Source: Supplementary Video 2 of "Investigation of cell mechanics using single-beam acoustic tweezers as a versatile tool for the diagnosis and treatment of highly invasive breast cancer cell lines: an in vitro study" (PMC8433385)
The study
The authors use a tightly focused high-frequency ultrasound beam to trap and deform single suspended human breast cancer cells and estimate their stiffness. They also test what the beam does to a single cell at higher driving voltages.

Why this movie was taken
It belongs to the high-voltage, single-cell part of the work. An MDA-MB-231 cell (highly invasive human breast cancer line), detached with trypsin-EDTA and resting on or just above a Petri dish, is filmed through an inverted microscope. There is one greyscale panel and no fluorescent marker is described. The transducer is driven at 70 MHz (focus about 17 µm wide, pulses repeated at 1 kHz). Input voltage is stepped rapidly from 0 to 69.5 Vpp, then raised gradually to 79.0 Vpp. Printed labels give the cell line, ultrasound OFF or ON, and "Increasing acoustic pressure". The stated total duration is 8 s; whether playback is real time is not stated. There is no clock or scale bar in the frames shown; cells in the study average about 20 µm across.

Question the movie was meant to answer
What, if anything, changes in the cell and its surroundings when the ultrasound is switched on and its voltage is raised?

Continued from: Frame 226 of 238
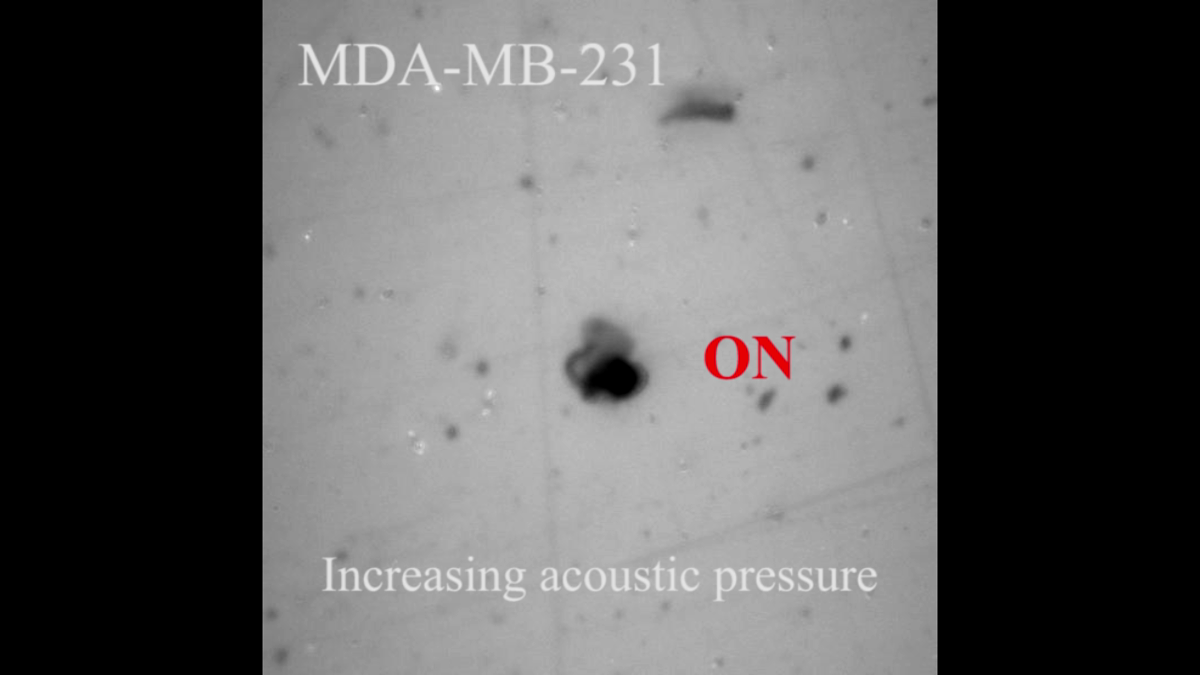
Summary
A suspended MDA-MB-231 cell keeps its shape because a contractile actin cortex, bound to the plasma membrane, balances cytoplasmic pressure. With ultrasound off (until about 4.5 s, assuming 238 frames over 8 s), the cell stayed a smooth, slightly oval body that neither moved nor blebbed. At about 4.5 s the beam came on, overlapping one edge of the cell. Through about 5.5 s, with pressure labelled as increasing, the cell held its place to within 1–2% of its width and kept its visible outline. Friction, weak adhesion and cortical elasticity could all have resisted the load.

By about 6.0 s a dark body the size of the marked focus had appeared there, and by 6.5 s it was opaque and the cell's outline was gone. Darkening then grew around a fixed core, first across the cell's near margin and then over its far part, from about 0.3 to 1.7 times the resting cell's area by 7.5 s. This speed points to physical injury rather than active blebbing or apoptosis. The authors report a black circular mark on the dish surface and simultaneous killing of the cell; dish marking, bubble formation, heating and membrane rupture could all contribute, but none is seen directly.

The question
The movie answers this partly. It clearly shows no definite response at first (frames 136 and 166), then abrupt local change during the pressure ramp: a dark body at the focus (181), loss of the recognisable cell (196), and spreading grey lobes (211, 226). In the surroundings, the neighbouring particle merges with the dark mass and two specks appear in one image and are gone in the next, while distant particles stay put, so bulk streaming is not evident.

The authors place the mark at 69.5 Vpp, yet here the dark body appears about 1.5 s after the ON label and 1 s after the rising-pressure label; whether label timing or accumulated exposure explains this is unknown. The movie does not establish what the dark material is, whether the membrane ruptured, or, without a viability marker, that the cell died. A new image comes only every half second, and with no voltage readout, no cell-free control and no frame after switch-off, the threshold, the cell's contribution and reversibility remain unknown.

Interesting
The cell was altered without first being captured. In the study's low-voltage movie a cell of this line, also at the edge of the trap, jumped into it about 0.6 s after switch-on. Residual adhesion may have held this one, or it lay at a different height in the beam. The sequence is clear; the cause is a guess. Compare cells on non-adhesive coating with attached cells, and a constant voltage with the ramp to separate threshold from accumulated exposure.

Most of the late darkening follows the focus and about half of it lies outside the cell's footprint, so much of it is probably not cell material. Marked dish plastic and gas or vapour pockets both fit, and displaced cell material could contribute; these frames cannot rank them firmly. Film at high speed with cavitation detection, membrane and nuclear dyes and propidium iodide, repeat on bare dish, and continue after switch-off.

If the ring marks 17 µm, the cell is about 1.8 times that wide, or roughly 30 µm, larger than the study's 20 µm average. It might be unusually large, perhaps polyploid, or slightly spread; equally, the ring may be only illustrative or the outline defocused. Confidence is low. A calibrated z-stack with DNA staining would tell.

